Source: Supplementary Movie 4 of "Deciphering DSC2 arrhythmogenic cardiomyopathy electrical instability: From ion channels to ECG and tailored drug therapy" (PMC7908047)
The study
The authors turn human induced pluripotent stem cells, from controls and from a patient with arrhythmogenic cardiomyopathy carrying a DSC2 missense mutation (R132C), into cardiomyocytes, and compare their contractile, electrical and calcium behaviour and their response to antiarrhythmic drugs. Zebrafish are also used to test the mutation.

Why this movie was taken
It is the control example for the video analysis of contraction, in which contrasted particles are tracked from frame to frame. It shows one field of an undissociated monolayer of control cardiomyocytes 60 days after differentiation began, with no drug or pacing described. Which of the two control lines is shown is not stated. Per the methods, imaging is phase contrast with a 10× objective at 37°C and 5% CO2; grey levels are optical contrast, with no fluorescent marker. Recorded at 30 frames per second; the file contains repeated frames, so playback timing is uncertain. No clock is printed. Scale bar 200 µm.

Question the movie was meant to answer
What spontaneous movement, if any, does a control monolayer show, with what rhythm and size, and is it the same across the field?

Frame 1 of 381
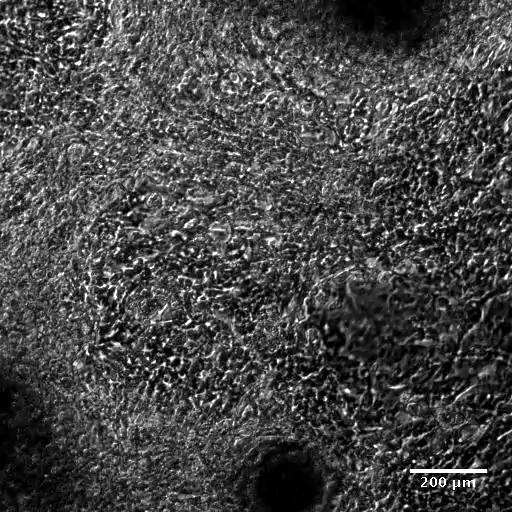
These human cardiomyocytes, 60 days into differentiation from a control stem cell line, form a continuous, electrically excitable sheet that has never been dissociated. In such cultures, cells with unstable resting potentials typically fire on their own. Gap junctions pass the action potential from cell to cell, calcium entering through L-type channels triggers further release from the sarcoplasmic reticulum, and sarcomeres shorten until the calcium is pumped away. Desmosomes, which contain the desmocollin encoded by DSC2, hold neighbours together under that load. This control carries no patient mutation, so its movement sets the reference for the R132C cells; no drug or pacing is described, so any beat should be the culture's own.

The tissue is confluent but uneven. Densely packed cells leave no obvious gaps, and elongated, curved borders run around some regions, suggesting locally aligned cells or matrix. Several opaque masses, one about 150–200 µm across, are probably thick multilayered clumps that block light; they may stiffen or anchor the sheet nearby. Refractile granules and cell edges supply the contrast that tracking will follow, but without a label cardiomyocytes cannot be told from any non-muscle cells. One frame cannot show whether the sheet is resting or contracting; that needs displacement over time.

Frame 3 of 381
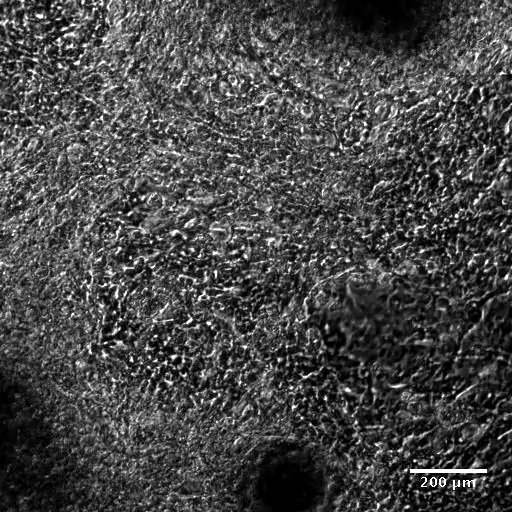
The sheet is actively moving, unevenly and with a slowing pace, so part of it is probably finishing one phase of a spontaneous beat. In the dense tissue below and beside the upper opaque clump, cell borders and granules shift together by about 10 µm, straight away from the clump: roughly 7 µm in the first step and 3 µm in the second. The curved border and aligned cells below move only about 3 µm or less. Stage drift would carry everything equally, so cells probably generate this motion: coupled myocytes pull neighbours along through their junctions, or release them. Moving cells need not be active themselves; they may be passively dragged.

The interval is nominally under 0.1 s, fast enough for a heartbeat and far too fast for crawling. A movement that dies away like this resembles the end of relaxation more than the start of shortening. The resting position is not yet known, however, and no cycle has completed, so rhythm is unknown. The quieter region may be stiffer, non-muscle, or activated at another time.

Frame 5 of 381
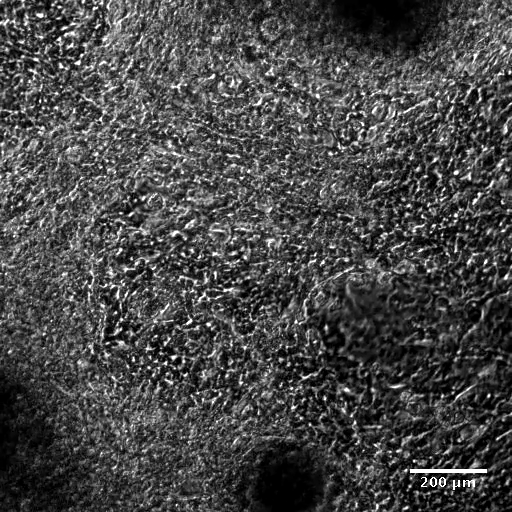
A new contraction is probably starting. The dense tissue beneath the upper opaque clump first comes almost to rest, then leaves that position abruptly and in a new direction. Recognisable round and oval cells jump roughly 5–10 µm sideways along the clump's underside, toward the middle of the field, and slightly away from the clump. Cells on the opposite side of the field also begin to move toward the middle, by up to about 6 µm. Two sides converging is what shortening of a coupled sheet would produce, whereas drift would carry both the same way. Cells farther below, including the curved border, shift 3 µm or less, so the tissue is deforming, as expected when myocytes pull against a stiffer or less active neighbour.

Beside the clump, cell outlines change contrast and a ring-like profile appears. Cells there probably also move through the focal plane, perhaps as thick tissue bulges while it shortens, so in-plane tracking would miss part of their motion.

The brief quiet before the jump makes that arrangement a likely resting position. The jump fits within one frame step, so its true speed is not resolved.

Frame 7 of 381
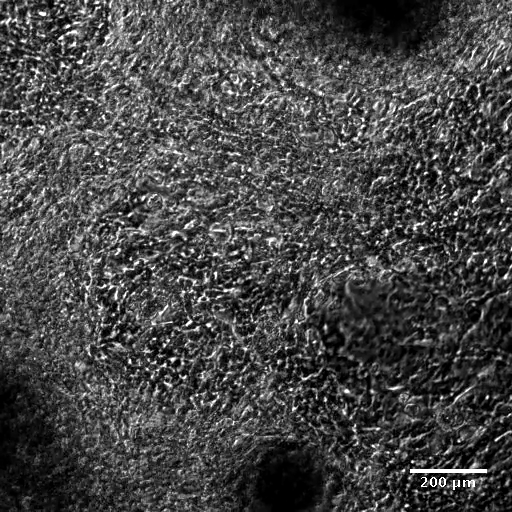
The pull beneath the upper opaque clump has swung round, which suggests that the contraction has a second stage with a different dominant pull. Cells just below the clump, including a recognisable slanted, rod-like profile, first travel farther toward the middle of the field and then move toward the clump, by about 13 µm over the two steps. They end about 10 µm nearer the clump than where they lay quietly before the jump. Simple elastic recoil should return them to that place rather than carry them past it, so myocytes nearer the clump, or in it, are probably still shortening and now win the tug.

The ring-like profile beside the clump disappears, supporting motion through focus. The sheet's far side takes part too: its cells move toward the middle, by up to about 12 µm near the far edge, then begin to slide back. The fine arc at the rim of the lower clump looks straighter. The curved border moves only about 3 µm but loses part of its sharp outline, so it is probably slightly tilted or lifted. Elongated cells below it shift only a few micrometres. No full cycle is established yet.

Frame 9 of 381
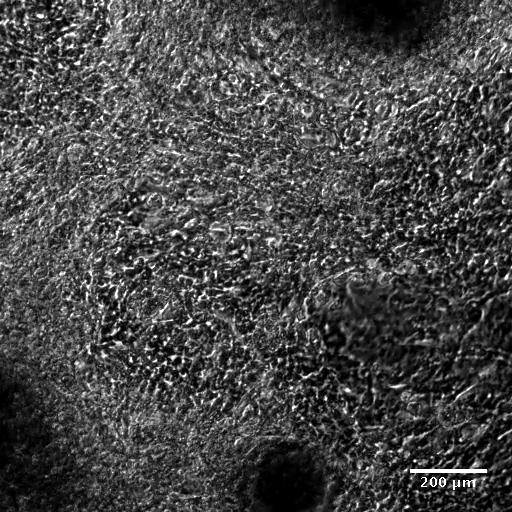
The sheet is relaxing, because cells in widely separated places return together to within a few micrometres of the arrangement they held before the jump. Cells below the upper clump move about 7 µm away from it and about 5 µm back outward, while those on the far side settle back the other way. Most of this return happens in the last step; one frame earlier the cells were still held about 10 µm toward the clump. The curved border regains its continuous, sharp outline, and the fine arc beside the lower clump bends again after looking straighter. Near the upper clump, round and oval cells come back into clear outline, consistent with tissue settling through the focal plane.

This places the earlier swing toward the clump inside the contraction and the recoil here, after it. In cardiomyocytes generally, SERCA and sodium–calcium exchange lower cytosolic calcium, crossbridges detach, and stretched sarcomeres, matrix and junctions spring back. Calcium is not seen here. The tissue has now left a quiet arrangement and nearly regained it, so one beat is almost complete; no rhythm can be given until it repeats.

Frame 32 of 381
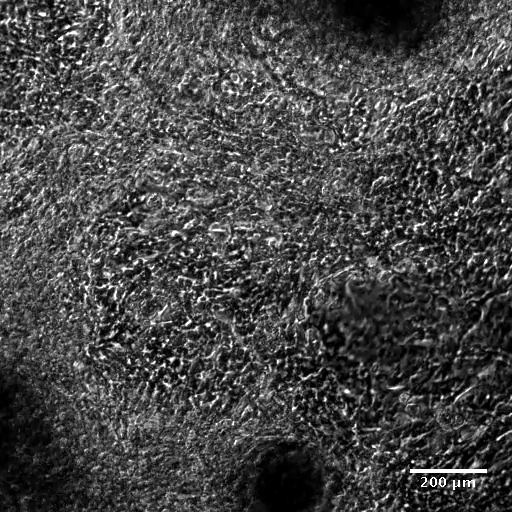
The monolayer now beats in a steady rhythm. Three new contractions begin after the first relaxation, about eight frames apart, and each starts from the same quiet arrangement, which is therefore the resting position. That spacing is nominally about 0.26 s, but playback timing is uncertain.

In the latest beat, cells beneath the upper clump lie still, then jump together by roughly 10–14 µm toward the middle of the field. They soon lose most of this sideways shift, yet they have not relaxed: they are now held about 11 µm nearer the clump than at rest. Shortening therefore again has two stages, first across the sheet and then toward the clump, as in the first beat. The blurred oval cells, dulled curved border and straighter lower arc fit tissue that is still contracted rather than tissue settling slowly.

This is expected when an action potential triggers calcium release through coupled myocytes, although neither is visible here. Each cell keeps the same neighbours, and no tear or lasting rearrangement appears, so the junctions carry the repeated load.

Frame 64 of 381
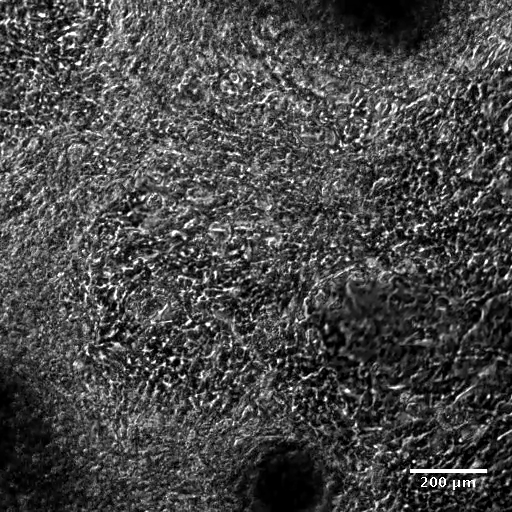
The control monolayer keeps beating at an unchanged rhythm: four more contractions begin in this stretch, again seven to eight frames apart. The beat also repeats in form. The sheet stays nearly still first, then cells beneath the upper clump move roughly 10 µm toward the middle of the field and swing toward the clump. Their sideways shift is now almost undone, but they remain about 8 µm nearer the clump than at rest, so the sheet is caught as relaxation begins. The ring-like profile beside the clump sharpens during the first stroke and softens afterwards, as in the first beat, so the tissue probably follows the same path through focus each time.

A reproducible path suggests that activation and mechanical anchoring stay similar from beat to beat, although neither is directly visible. The curved border is clearer than at the previous note, which fits this slightly later point in the contraction. Cells return to the same places between beats and keep their neighbours, with no visible tearing or lasting distortion.

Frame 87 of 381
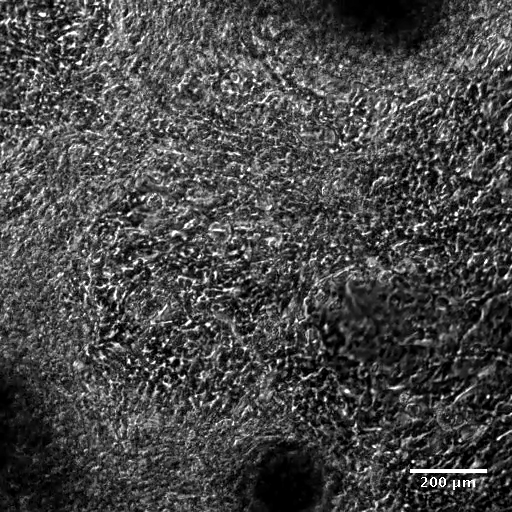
The control sheet has beaten three more times along the same path, with the contractile pattern unchanged. In the latest beat, dense cells below the upper clump, toward the edge of the field, stay almost still, then jump roughly 10 µm toward the middle in one step. Over the next two frames most of the sideways shift is lost, but the cells swing about 11 µm toward the clump, so they are redirected rather than relaxed. Cells lower in this region move less. That gradient still fits locally strong shortening in coupled myocytes pulling on stiffer or less active tissue.

The change of direction probably means that different groups of myocytes dominate in turn, with the tissue in or near the thick clump pulling longest. Faint oval cells and a straighter, duller curved border accompany this second stage, so tissue height probably changes as part of the contraction. Ring-like profiles also sharpen in the lower, elongated tissue, so that quieter region probably tilts or moves through focus with the beat.

Neighbours stay together without lasting displacement, suggesting adhesion withstands the load here. The jump is too quick for this frame spacing to give a shortening speed.

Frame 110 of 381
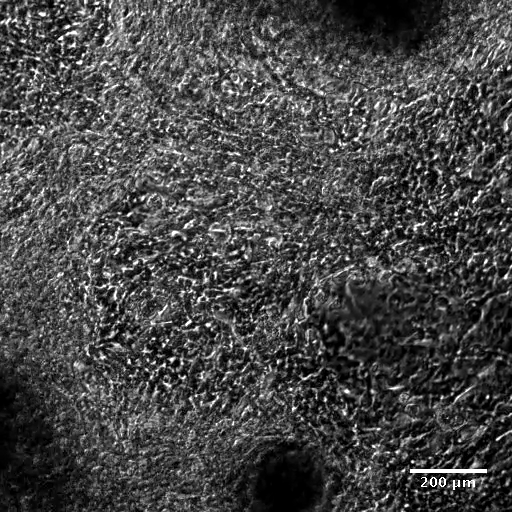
The control monolayer has kept its beating pattern through three more beats, again seven to eight frames apart, and its structure is unchanged. At matching phases, the dense cells below the upper clump lie within about 1–2 µm of their earlier places, with the same neighbours. The same oval cells are faint and the curved border is again dulled, because the sheet is caught at nearly the same point of its contraction. Beats therefore seem to leave no accumulated displacement: myocyte shortening is balanced by elastic recoil, while cell–cell and matrix attachments hold.

In the latest beat, these cells stay still, shift roughly 10 µm toward the middle of the field in one step, then swing about 10 µm toward the clump, where they remain. Cells near the lower clump move only about 3 µm and those in the elongated tissue about 5–7 µm, so the regional difference persists. A consistent activation route could explain this repeatability, but so could fixed anchoring under varying activation. The steady spacing argues for one stable pacemaker source, though its position is not visible.

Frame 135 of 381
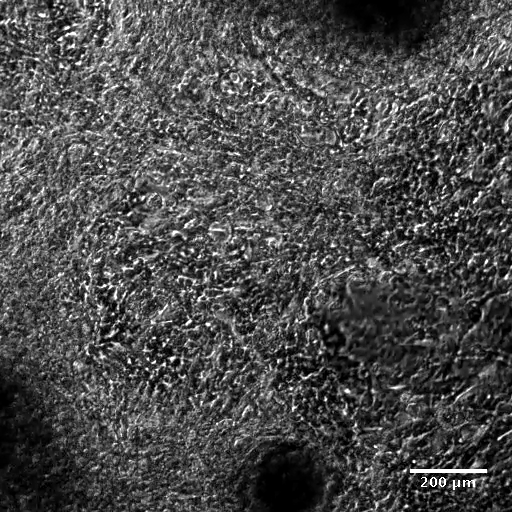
The control sheet contracts on the side away from the dense tissue too, so movement is less confined to the tissue beneath the upper clump than earlier notes implied. Cells on this far side start at their resting places and move toward the middle of the field, against the direction taken by cells below the clump. They travel about 5 µm around the arched and ring-shaped profiles and roughly 10 µm nearer the edge, and then slide back. The two sides therefore approach each other as the sheet shortens, and distance from an anchor or active group probably sets how far each cell travels. Below the upper clump, the tissue has meanwhile entered its second stage and is held about 10 µm toward the clump.

Three beats begin in this stretch, still about eight frames apart, so one full far-side excursion and rest fills one cycle. During the last of them, a dense far-side patch abruptly sharpens and blurs, but brightness jumps and the field shifts by about 1 µm even at rest, as in none of the preceding beats. That is probably a disturbance of the dish or light, not a change in contraction.

Eight frames is nominally 0.27 s, brief for stem cell-derived cardiomyocytes, so playback may be faster than real time. Neighbours and resting layout persist, suggesting stable coupling and adhesion.

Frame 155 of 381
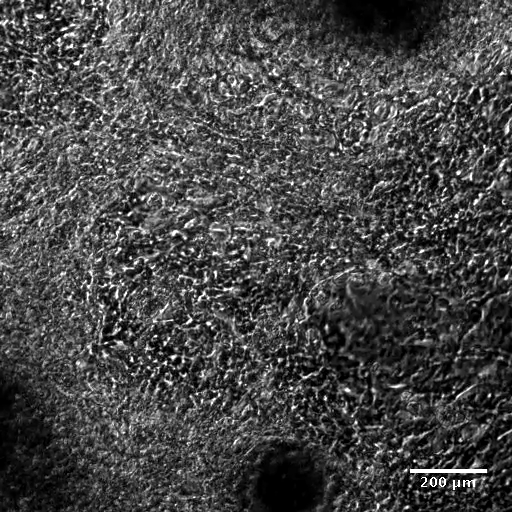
The same tissue between the upper clump and the edge of the field contracts twice more and relaxes completely each time. In the latest beat, its cells begin at their resting places, jump roughly 10 µm toward the middle of the field essentially in a single step, and then swing about 10 µm toward the clump. They are held there for about two frames and are back at rest roughly five frames after the jump. Shortening looks abrupt and the return slower, as expected when calcium removal and elastic recoil outlast a brief, coordinated activation.

The sheet is now in the quiet interval before its next beat. The curved border is long and sharp again, the oval cells beneath the clump are distinct, and the arc beside the lower clump bends once more. Their blurring therefore belongs to the contracted state and clears within each cycle; it is neither lasting remodelling nor a recovery spread over several beats.

The two contractions begin about eight frames apart, the same spacing as before, so the brief disturbance of the previous stretch did not alter the rhythm. The nominal interval is about 0.26 s, but the true time remains uncertain.

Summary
This control cardiomyocyte sheet beats repeatedly, in a very regular rhythm, with no stimulus described. In such cultures, spontaneous action potentials spread through gap junctions, calcium release shortens sarcomeres, and calcium removal plus elastic recoil restores length.

Forty-eight contractions begin in the 381 frames, one every 7.9 frames (nominally 0.26 s), and 20 of them fall by frame 155. Each beat has two stages. First, within about one frame, the two sides of the sheet converge on the middle. Then the dense tissue swings 10–12 µm toward the upper clump, while cells on the lower far side move back past rest, toward the clump at that edge. The sheet stays displaced for about half the cycle, returns by four to five frames after the jump, and lies still for about a quarter of the cycle.

The curved border dulls during the second stage (frames 7, 32, 87, 110) and is sharp at rest (frames 4, 155), so its blurring belongs to each contraction. Cells keep their neighbours and return to place, so junctions and matrix withstand the load.

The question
The movie answers most of it. It shows spontaneous, regular beating: intervals vary by only about 0.5%, and the apparent 7–9 frame spread comes from coarse sampling and from every tenth frame being a repeat. The nominal rate, about 227 per minute, cannot easily be real. Control cells in a later study of the same DSC2 variant fired at about 0.33 Hz singly, with action potentials of about 430 ms (PMC9960914), longer than this whole cycle. Playback is therefore probably accelerated, and true rate and shortening speed remain unknown.

Cells near the upper clump move roughly 10–15 µm per beat, and far-side cells 5–13 µm, most near the edge. Movement is not uniform: tissue around the lower clump and curved border moves about 3–4 µm and elongated cells about 5–7 µm. All regions beat at one rate, and motion begins everywhere within about one twentieth of a cycle, so the field is nearly synchronous although directions differ.

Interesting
First, the two-stage path is clear; its cause is a guess. The thick clumps may shorten later or longer than the sheet and win the tug once it starts to relax. Stiff culture surfaces are known to give multiphasic contractions in such monolayers even where action potentials are identical, because cells differ in function and adhesion (PMC9299844). Calcium imaging with strain maps, or the same sheet on a soft gel, would separate these.

Second, displacement falls steeply over short distances. Clumps or stiff matrix may anchor the sheet, or some regions may contain few myocytes. The gradient is clear; its cause is not. Troponin and vimentin staining, traction measurements, or cutting around a clump would test this.

Third, beats follow nearly the same path and interval throughout. One stable pacemaker, inside or outside the field, would explain this. I am confident of the repeatability and unsure of the source; no clear travelling wave is resolved. Optical mapping of voltage, with time-stamped high-speed video, would locate where each beat starts.

